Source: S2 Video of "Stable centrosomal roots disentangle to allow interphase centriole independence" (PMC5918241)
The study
The author uses genome editing, live imaging and cell fusion in cultured human cells to study fibres of the protein rootletin (called roots) at the centrosome: their form, their assembly, and their relation to the position of the two centrioles.

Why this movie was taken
To follow endogenous rootletin at centrosomes in living, cycling cells. The cells are Cal51, a diploid human breast cancer line, with meGFP inserted by CRISPR at the rootletin (CROCC) gene. Green is rootletin-meGFP (roots). Red is stably co-expressed NEDD1-mRuby3, which marks the pericentriolar material (the protein coat around the centrioles) and was used to track centrosomes independently of the green signal. Blue is SiR-Hoechst (DNA), used to stage mitosis. The grey layer looks like bright-field, though the caption does not mention it. Single panel; each frame is a maximum-intensity projection of a 3D confocal stack, 12 min apart, 110 frames (about 22 h). No clock or scale bar is visible; pixel size is not given.

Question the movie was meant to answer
Does the amount of rootletin at the centrosome change over the cell cycle, and if so, when and how quickly?

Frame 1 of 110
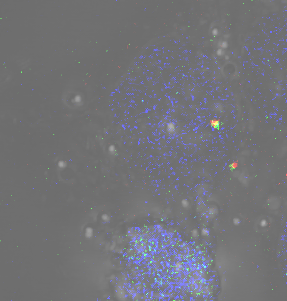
Rootletin is a long coiled-coil protein that assembles into fibres, the roots, anchored at the proximal ends of centrioles. In interphase, work in other cells shows that roots from the two centrioles intermesh and, with C-Nap1 and other linker proteins, help keep the centrioles together. Before mitosis, the kinase Nek2 is known to promote linker release so that the centrosomes can move apart and build a bipolar spindle. Because meGFP sits on the endogenous protein, its signal should follow the cell's own rootletin pool. NEDD1, which recruits γ-tubulin to the pericentriolar material, keeps each centrosome traceable even if its roots disappear, so the movie can test whether and when rootletin is lost and regained.

The central cell is in interphase: its DNA fills a broad, smooth-edged nucleus with no condensed chromosomes. Two NEDD1 foci lie at one side of this nucleus, each with rootletin directly beside or overlapping it, so both carry roots. They are roughly a third of a nuclear width apart, with no visible fibre bridging them. They probably belong to this cell, although a neighbouring nucleus is close; one frame cannot separate G1 from G2. The ragged, strongly DNA-stained body below, with scattered green-channel signal and no clear NEDD1 focus, is probably a dying cell whose green signal may be autofluorescence.

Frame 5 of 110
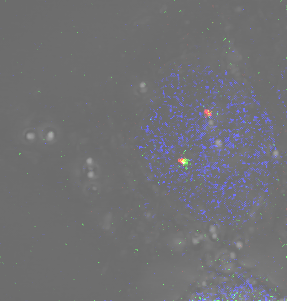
The two centrosomes move independently within one interphase cell, so if a rootletin linker joins them, it does not hold them at a fixed distance. Both NEDD1 foci stay with this nucleus, supporting the earlier guess that they belong to this cell. They draw apart, almost meet at frame 3, separate to about three-quarters of a nuclear width by frame 4, then partly close again. Such back-and-forth excursions within 48 minutes do not look like the one-way separation that builds a spindle, and the DNA remains uncondensed. Motors and microtubules probably push and pull each centrosome. Projection hides depth, so true distances may be larger.

Rootletin is unequal: one centrosome keeps a large root, while the other has only a faint one, nearly undetectable at times. This is probably centriole-to-centriole asymmetry, perhaps related to age; the faint signal is too close to noise to establish loss. The large root sits to one side of its NEDD1 focus in changing directions, consistent with a root fixed to a turning centriole.

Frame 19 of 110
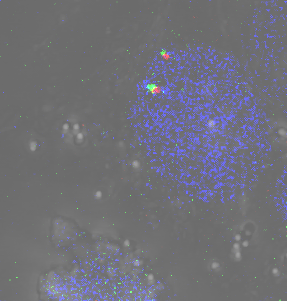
The cell is still in interphase, with DNA uncondensed, and over these 2.8 hours its two centrosomes repeatedly separate widely and come back together. By frame 10 they lie at opposite sides of the nucleus, about three-quarters of a nuclear width apart. By frame 14 they sit side by side with their rootletin signals touching, yet at 15 the smaller-root one is out beyond the nucleus, about a full nuclear width away, before they close to about a quarter by 19. Such reversals without chromosome condensation strengthen the case against spindle-building separation. The contact at 14 could let roots intermesh, but it may be chance meeting or overlap in projection, and it broke within 12 minutes.

Both centrosomes now carry a clear root. The formerly faint one is readily detected from about frame 10, though they remain unequal, and summed rootletin at frames 15 to 19 is about 40% higher than at 1 to 8. NEDD1 does not rise with it, so roots are probably accumulating rather than coming into better focus. There is no sign of rootletin loss. The denser SiR-Hoechst signal may simply be dye uptake, so it cannot show DNA replication.

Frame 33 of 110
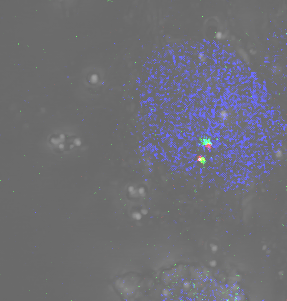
The cell remains in interphase, with a smooth, uncondensed nucleus, and both centrosomes keep their roots through another 2.8 hours of wandering. They are side by side at frame 21, about half a nuclear width apart by frame 24, close again by 28, apart at 31 and close at 33. Repeated approach and escape suggests that any link between them is weak or intermittent, while each root stays attached to its own NEDD1 focus. Rootletin on a centriole therefore does not by itself guarantee close pairing.

The excursions look unequal. If root size identifies each centrosome across frames, the larger-root one stays over the nucleus after frame 21, while the smaller-root one reaches beyond its edge at 24 and near its opposite edge at 31. In other cultured cells, the mother centriole stays central in G1 while the daughter roams, so the larger root may mark the mother, but no age marker is present. Root size still differs, with no sustained rootletin loss.

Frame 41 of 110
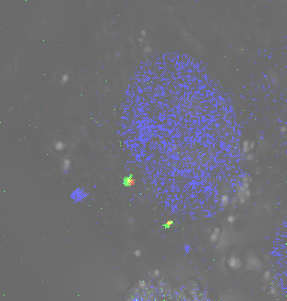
The cell is still in interphase, its DNA uncondensed, and its two centrosomes keep meeting and parting, now beside the nucleus rather than over it. They separate at frame 34, lie close together at 36 and 37 with rootletin between their NEDD1 foci at 37, then part by 38 and end about half a nuclear width apart. The roots could have intermeshed during that contact, but if so, the link yielded within 12 minutes, probably to motor and microtubule forces.

The larger-root centrosome also moves from over the nucleus to just outside its edge, weakening my earlier suggestion that it marks a stationary mother, although the smaller-root one usually lies farther out. Both roots persist and remain unequal, with no sustained rootletin loss. A further rooted NEDD1 focus, seen only at 34 well away from this nucleus, probably belongs to a neighbouring cell.

Small SiR-Hoechst-positive bodies lie in the cytoplasm, as they have on and off since about frame 13. They could be dye-accumulating lysosomes, engulfed debris or micronuclei; they are not evidence of mitotic condensation.

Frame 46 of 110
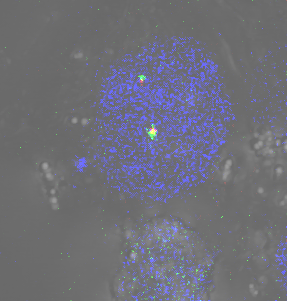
The cell is still in interphase, with a smooth, uncondensed nucleus, and over this hour its smaller-root centrosome roams while the larger-root one drifts. The two close to about a quarter of a nuclear width at frame 42, part to more than half by 43 and close again at 44 and 45. Between 45 and 46 the smaller-root centrosome, if root size identifies it, crosses about two-thirds of a nuclear width past its partner to the other side. Only directed pulling, probably by dynein on microtubules, easily explains such a jump in 12 minutes. The larger-root centrosome instead moves stepwise from the nuclear edge to over the nucleus, partly restoring the idea that it is the mother.

Both keep their roots through these movements, so any link is still too loose or intermittent to fix their spacing, and rootletin shows no sustained loss. A third rooted NEDD1 focus, seen at 43 and 44 beyond the nucleus's far side, probably belongs to a neighbouring cell.

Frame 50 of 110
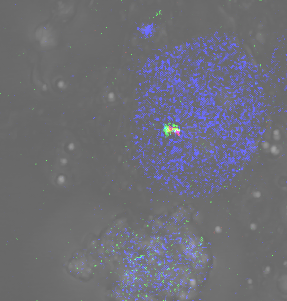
The two centrosomes now come together and stay together, the longest close pairing I have noted so far, while the nucleus remains in interphase. They close from about 0.4 of a nuclear width at frame 46 to side by side at 47, with rootletin continuous between their NEDD1 foci as if the roots meet end to end. From 48 to 50 their roots form one merged mass, and the pair turns and shifts toward the nuclear edge without parting.

That shared movement is what intermeshed roots would produce, so a link may have formed. Dynein drawing both centrosomes to one microtubule focus could also hold them together, and the projection hides separation in depth. The larger merged signal probably reflects overlapping roots, so it is not evidence of more rootletin.

One SiR-Hoechst body travels about two-thirds of a nuclear width around the nucleus between 48 and 49, which favours a transported lysosome or engulfed debris over a micronucleus.

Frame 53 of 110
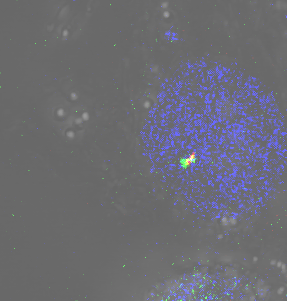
The two centrosomes stay paired for another 36 minutes, about 72 minutes since frame 47, while the DNA remains uncondensed in a smooth interphase nucleus. Their NEDD1 foci stay within about a tenth of a nuclear width of each other, and the pair tilts as a unit between frames 51 and 53. After hours of brief encounters, this favours a more stable association, either a root-based linker or microtubule forces that now keep both centrosomes at one site.

The roots do not settle which. At frame 51 the larger root lies mainly on the outer side of its NEDD1 focus and the smaller beside the other focus, with little rootletin between them. This weakens my reading at frame 50 of a single merged mass, although a thin fibre could go undetected. Both roots remain and stay unequal, so pairing has come without rootletin loss.

The SiR-Hoechst body nears the nucleus, apparently overlaps its edge at 52 and is clear of it at 53, again favouring a mobile cytoplasmic body.

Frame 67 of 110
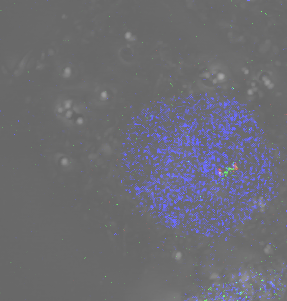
The centrosome pair now behaves as if loosely tethered. Over another 2.8 hours the two NEDD1 foci repeatedly part and close but never get more than about a sixth of a nuclear width apart, against up to a full width before. From frame 62 to 67 they also cross about a third of the nuclear width together, although nuclear rotation could contribute.

Rootletin increasingly lies between the foci: the smaller root faces its partner at 58, and by 67 a thin, broken strand spans most of the gap. That is the arrangement expected of intermeshed roots, and it strengthens the linker reading that frame 51 had weakened. The gap without obvious rootletin at 65 means microtubule forces could still be holding them together.

The roots meanwhile begin to shrink. Summed rootletin slips from about frame 64 and by 66 to 67 is only about 40% of its level at 54 to 60. NEDD1 stays nearly level from 62 to 67, so focus or bleaching explains little of this, and the fall also holds between frames with well-separated foci (57, 65 and 67), so it is not an effect of overlap. Early Nek2-driven release would do this, although the DNA remains uncondensed and the centrosomes are still close.

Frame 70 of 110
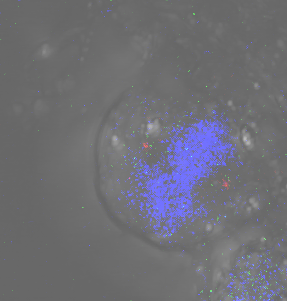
The cell enters mitosis, and the rootletin loss already under way comes close to completion. At frame 68 each NEDD1 focus still carries a small root, but the strand seen between them at 67 is gone, and summed rootletin is only about a third of its level at 54 to 60. By 69 only specks remain beside the foci, about a tenth of that level, and the foci have parted to about a third of a nuclear width, beneath coarser, probably prophase DNA. By 70 the cell is rounded and its DNA forms a dense, ragged band between the two NEDD1 foci, as expected in late prometaphase or early metaphase; only faint traces of rootletin remain at the poles.

Summed NEDD1 at 70 is about as high as at 64 to 67, so neither lost focus nor bleaching explains the missing roots. The fall thus took about an hour, with the last large step between 68 and 69, and about two-thirds of the rootletin had gone before the foci parted or the DNA visibly coarsened. That order fits Nek2 releasing the roots before kinesin-5 drives the poles apart, though neither is reported here. Whether rootletin disperses or is degraded is unresolved.

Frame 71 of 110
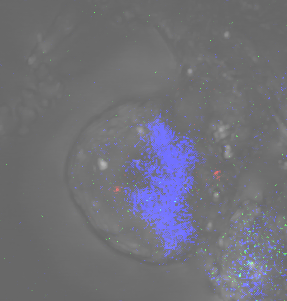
The cell is aligning its chromosomes between two spindle poles that have now lost their last detectable rootletin. In the 12 minutes since frame 70, the chromosomes gather into a narrower, denser plate, although some DNA still protrudes toward one pole, so late prometaphase or early metaphase remains the best staging. The sister chromatids have not separated.

The pole-to-pole axis and plate turn together by about 35 degrees, as expected if spindle microtubules hold them as one unit. Cortical dynein pulling on astral microtubules could turn the spindle, but the cell outline also shifts, so rotation of the whole cell may contribute. The NEDD1 foci are about 13% farther apart, which could be spindle lengthening or less tilt in depth.

Both NEDD1 foci remain distinct, while nearby rootletin signal is no stronger than the scattered background. The traces left at frames 69 and 70 have thus gone, so the loss is a sustained decline run to completion, and the poles keep their pericentriolar material without visible roots.

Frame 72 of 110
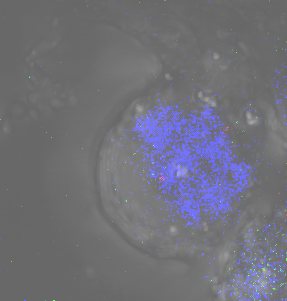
The spindle has probably tipped in depth, so the chromosomes are now seen partly face-on. The DNA spreads from a narrow plate into a broad, patchy mass with a sparser middle, while the NEDD1 foci come about 20% closer in projection and lie at its opposite edges. The projected pole axis also turns by roughly another 30 degrees. Tilting would reveal a metaphase plate as a ring around the spindle axis, and the sparser middle fits that. Early anaphase is less likely, since the poles come closer in projection rather than moving apart and no clean gap divides the DNA.

Unbalanced cortical dynein pulling on astral microtubules could tip the spindle, though the shifted cell outline means the whole cell may also be rolling.

Neither pole shows rootletin above the scattered background, about 36 minutes after the collapse at frame 69, while NEDD1 persists, though fainter at both poles, so rootletin recovery has not visibly begun.

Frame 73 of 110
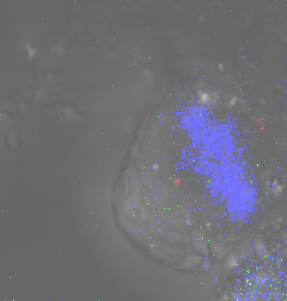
The spindle has tipped back so that its axis lies closer to the imaging plane, and the cell is in metaphase with its sister chromatids still together. The DNA is again one dense, elongated plate, roughly perpendicular to and midway between the two NEDD1 foci, which are about 20 to 25% farther apart in projection. This confirms that the broad, sparse-centred mass at frame 72 was a tilted plate. The projected pole axis has hardly turned, so the motion was mainly in depth, probably from cortical dynein pulling on astral microtubules or from the whole cell rolling.

Some DNA still bulges toward one pole, which could be residual tilt or chromosomes not fully aligned. Incomplete attachment would keep the spindle checkpoint active, but the movie does not report that.

NEDD1 is clearer at both poles than at 72, yet neither carries a root; the few rootletin specks near one pole do not form a cluster on its NEDD1 focus. Roots thus remain undetectable about 48 minutes after frame 69, through metaphase.

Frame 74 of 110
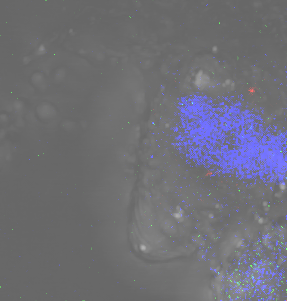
The spindle turns and tips again while the cell remains in metaphase. The projected pole axis and the DNA swing the same way, by roughly 30 to 40 degrees, so chromosomes and poles still move as one unit. The plate broadens and its middle becomes patchy, while the NEDD1 foci come about 10% closer; a modest tilt in depth explains both. Early anaphase is less likely, as no gap divides the DNA and the poles have not moved apart, though overlap could hide a very early split. Repeated tipping at 72 and 74 suggests that the spindle is not firmly oriented, probably because of changing dynein pulls at the cortex. The cell outline also shifts, so the whole cell may be rolling.

About 48 minutes after the compact plate first appeared at 70, segregation is not evident. NEDD1 persists at both poles, fainter at one, but neither has rootletin above background an hour after the collapse at 69.

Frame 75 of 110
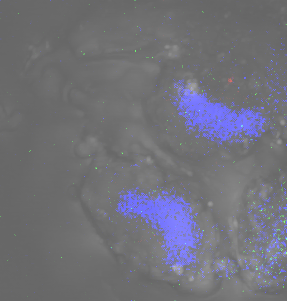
The cell has divided its chromosomes: within the 12 minutes since frame 74, the sister chromatids separated and cytokinesis is well advanced. Two dense DNA sets now lie about one plate-length apart, one in each half of the cell, with inward-cut outlines and a boundary between them, as in late anaphase or telophase. Each set curves around its own pole, as expected when spindle microtubules pull centromeres poleward. They moved apart along the pole axis seen at 74, so that orientation became the division axis despite the earlier tipping. APC/C-driven cohesin cleavage probably triggered separation, and an actomyosin ring probably drives the furrow.

One NEDD1 focus sits at the outer, concave side of its DNA set, without a root. The other pole shows only faint NEDD1 specks, from pericentriolar shedding or focus, so rootletin is less testable there. No root is evident about 72 minutes after frame 69, so chromosome segregation has not brought visible rootletin recovery yet.

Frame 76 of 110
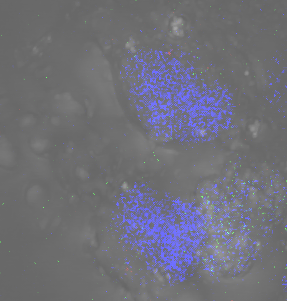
The two daughter cells are leaving mitosis and rebuilding their nuclei. In 12 minutes each dense, curved chromosome set has become a broader, paler, patchy nucleus, roughly half again as thick, as expected in telophase as chromatin decondenses. Loss of Cdk1 activity and dephosphorylation of chromosomal proteins probably drive this, with nuclear envelopes re-forming, though no envelope marker is present. The nuclei remain well apart, with DNA-free space between them and cell borders facing it, so the furrow has probably closed; final abscission cannot be judged.

NEDD1 has weakened to a small focus at the outer edge of one nucleus, with another speck nearby, and to faint specks beside the other. Shedding of the mitotic pericentriolar coat would do this, though focus may contribute. Rootletin near these sites is still only isolated specks like the background. No recovery is visible about 84 minutes after frame 69, but with NEDD1 this faint, a small root could be missed.

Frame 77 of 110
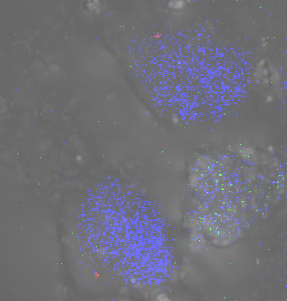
The two daughter cells continue into early G1, and each now shows one distinct NEDD1 focus that still has no root. Their nuclei have gone from thick, uneven crescents to fuller, rounder and paler masses, as expected when chromatin decondenses and nuclei expand by import through a re-formed envelope. The nuclei are also about 25% farther apart, probably because the daughters are re-attaching and spreading away from each other.

The clearer NEDD1 at both sites, one at a nuclear edge and the other just beyond its nucleus, suggests that focus or noise contributed to the weakness at frame 76, so shedding alone is not the full explanation. Each daughter has inherited a centrosome, making the test for rootletin firmer than it was then: neither focus has signal above the scattered specks. Roots thus remain undetectable about 96 minutes after frame 69 and 24 minutes after chromosome separation was first seen, so nuclear rebuilding visibly precedes root reassembly, although a very small root would go undetected.

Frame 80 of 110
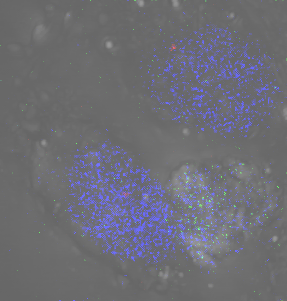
The daughter cells go deeper into early G1 without visibly rebuilding their roots. Over 36 minutes both nuclei keep enlarging, by roughly a quarter in projected area, while their SiR-Hoechst signal becomes paler and more even, as expected from nuclear import and further chromatin decondensation. Spreading and flattening of the cells probably contribute.

Each daughter keeps one NEDD1 focus that moves relative to its nucleus. One goes from the nuclear edge to well over the nucleus and back; the other moves from outside to the edge, then nearly to the middle by frame 80. Microtubule motors or nuclear rotation could do this. A single focus fits two centrioles still too close to resolve.

Neither focus holds rootletin above the scattered specks at 80, about 132 minutes after frame 69 and an hour after chromosome separation was seen. Roots have thus already been missing for longer than they took to disappear, though NEDD1 is faint in one daughter at 80, so a small root could escape detection there. The nuclei are slightly closer than at 77, so the separation noted there was not sustained.

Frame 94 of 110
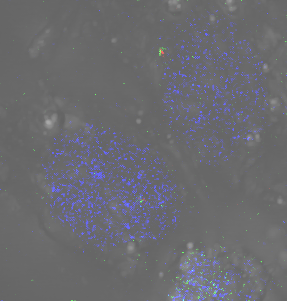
The daughter cells begin rebuilding their roots in G1, hours after their nuclei re-formed. At frame 85 both NEDD1 foci are clear but have no root, so rootletin's absence then is not just lost focus. In the daughter whose centrosome mostly lies at or beyond the nuclear edge, a few rootletin specks sit against NEDD1 in every frame from 86 to 91 and strengthen step by step. They dip at 92, then by 94 a distinct cluster surrounds and flanks the focus. Its sister, with its centrosome over the nucleus, follows slightly later, with specks at 89 and 90, none at 91, and a small root again from 92 to 94.

Recovery thus becomes visible about 3.5 to 4 hours after the collapse at 69, against about an hour for the loss, and by 94 the two daughters together hold about a quarter of the parent's interphase signal. Falling Nek2 activity probably permits reassembly, while slow recruitment or new rootletin synthesis may set its pace; total protein is not measured.

The nuclei become paler and more even as they spread. Both centrosomes still roam, one crossing nearly half of its nucleus between 89 and 92. Each daughter shows one NEDD1 focus, so whether one or both centrioles regain roots is unresolved.

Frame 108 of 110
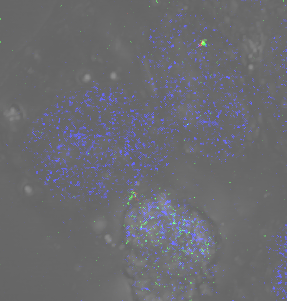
The daughter cells continue rebuilding their roots in G1, slowly and unevenly. In the daughter that showed a rootletin cluster at frame 94, rootletin dips beside NEDD1 at 96, returns at 97 and then grows; by 106 and 108 it forms a compact root to one side of the focus. Its sister keeps only small patches through 105, then shows a longer root extending from NEDD1 at 106. At 108 that root lies against the probable dying cell, whose own green-channel signal blurs its extent.

Substantial roots in both daughters thus appear about 6 hours after chromosome separation was first seen, and together they hold nearly half of the rootletin signal the parent carried before its loss. This supports gradual assembly rather than rapid return of a released pool, although bleaching could hide some of the recovery. Focus and root orientation probably add to the fluctuation, and slow synthesis or recruitment could each limit the pace.

Both centrosomes still move on and off their nuclei, so regaining roots has not anchored them to one place. Each NEDD1 focus remains essentially single, so a root linking two centrioles cannot be resolved. The two nuclei have also come together, probably as the cells migrate.

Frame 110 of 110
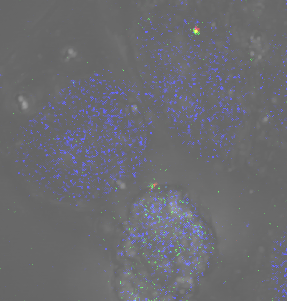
Both daughter cells keep their rebuilt roots in G1, about 7 hours after chromosome separation was first seen, with no clear further growth in these 24 minutes. In one daughter, the compact root overlaps NEDD1 but shifts from one side of it to the other, as expected if the root is fixed to a turning centriole. Its sister's centrosome is clear of the probable dying cell at frame 109 and still carries rootletin, so this signal is not just autofluorescence. The patch is smaller than at 108, so some of the extent seen then may have come from that cell.

At 109, NEDD1 specks flank this rootletin, possibly two centrioles beginning to resolve, but they are too faint to establish a linker. The two nuclei stay close together.

Rootletin at centrosomes thus falls over about an hour up to and into mitosis, with its last large step within 12 minutes as the DNA coarsens, and returns over hours in G1. That is consistent with Nek2-triggered release followed by slow reassembly.

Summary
Rootletin fibres, or roots, sit on centrioles and in other cells help link them until Nek2 releases the link before mitosis. Here both centrosomes of one interphase cell carried unequal roots, which grew over the first hours. For about 9 h the centrosomes wandered, meeting briefly and parting by up to about a full nuclear width, probably moved by motors and microtubules. From 9.2 h (frame 47) they stayed close, though a root-based link was not proven.

Rootletin began to fall at about 12.6 h (frame 64), while the DNA was still uncondensed and the centrosomes close. It had dropped by about two-thirds at 13.4 h (frame 68) and nearly vanished at 13.6 h (frame 69), as the DNA coarsened and the centrosomes separated. A spindle with NEDD1 at its poles but no visible roots aligned the chromosomes by 13.8–14 h (frames 70–71) and tipped repeatedly. The sister chromatids had separated by 14.8 h (frame 75). The daughters rebuilt their nuclei first, each inheriting a NEDD1 focus without a root. Small rootletin specks appeared in one daughter from about 17 h (frame 86) and in the other from about 17.6 h (frame 89). Both had distinct roots by about 21 h (frame 106), still present at 21.8 h (frame 110).

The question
Yes, centrosomal rootletin changes over the cell cycle. It persists through most of interphase, falls to about 40% of its earlier level by frames 66–67, to about a third by 68 and to about a tenth by 69–70, and is undetectable by 71. The loss thus takes about an hour and begins before visible condensation, with its last large step within 12 minutes at mitotic entry (68–69). No root is visible through chromosome segregation and early G1 (71–85). Rootletin then returns slowly and unevenly from 86–89, reaching nearly half of its earlier level, summed over both daughters, by 106–108. NEDD1 stays nearly level while rootletin falls and is clear at 70, 71, 77 and 85, so neither lost focus nor bleaching explains the absence.

The movie answers loss and its timing clearly for this cell, but recovery rate only partly. Late signals are faint, bleaching may lower apparent recovery, and release cannot be told from degradation.

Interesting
1. Rooted centrosomes roamed for hours, then stayed close for about 4 h before mitosis (frames 47–67). Linkage or microtubule organisation may change late in interphase. The switch is fairly certain, its cause is not. Test: add a cell-cycle reporter, then deplete rootletin or C-Nap1, or depolymerise microtubules.

2. Rootletin fell by about two-thirds before the centrosomes parted, and the strand between them at 67 was gone at 68. Roots may be trimmed gradually, so that the link weakens before a final release. The early fall is fairly certain for this cell, since NEDD1 did not fall with it; the broken link is low confidence, as the strand was thin. Test: image every minute at higher resolution, with and without Nek2 inhibition.

3. The parent's two roots differed in size, and one daughter regained rootletin earlier and more strongly than the other. Centriole age might set rootletin loading. The size difference is fairly certain, the staggered return moderately so because NEDD1 was in view in both daughters, and the link to age is a guess. Test: mark the older centriole with a distal-appendage protein and measure root intensity in many sister pairs.

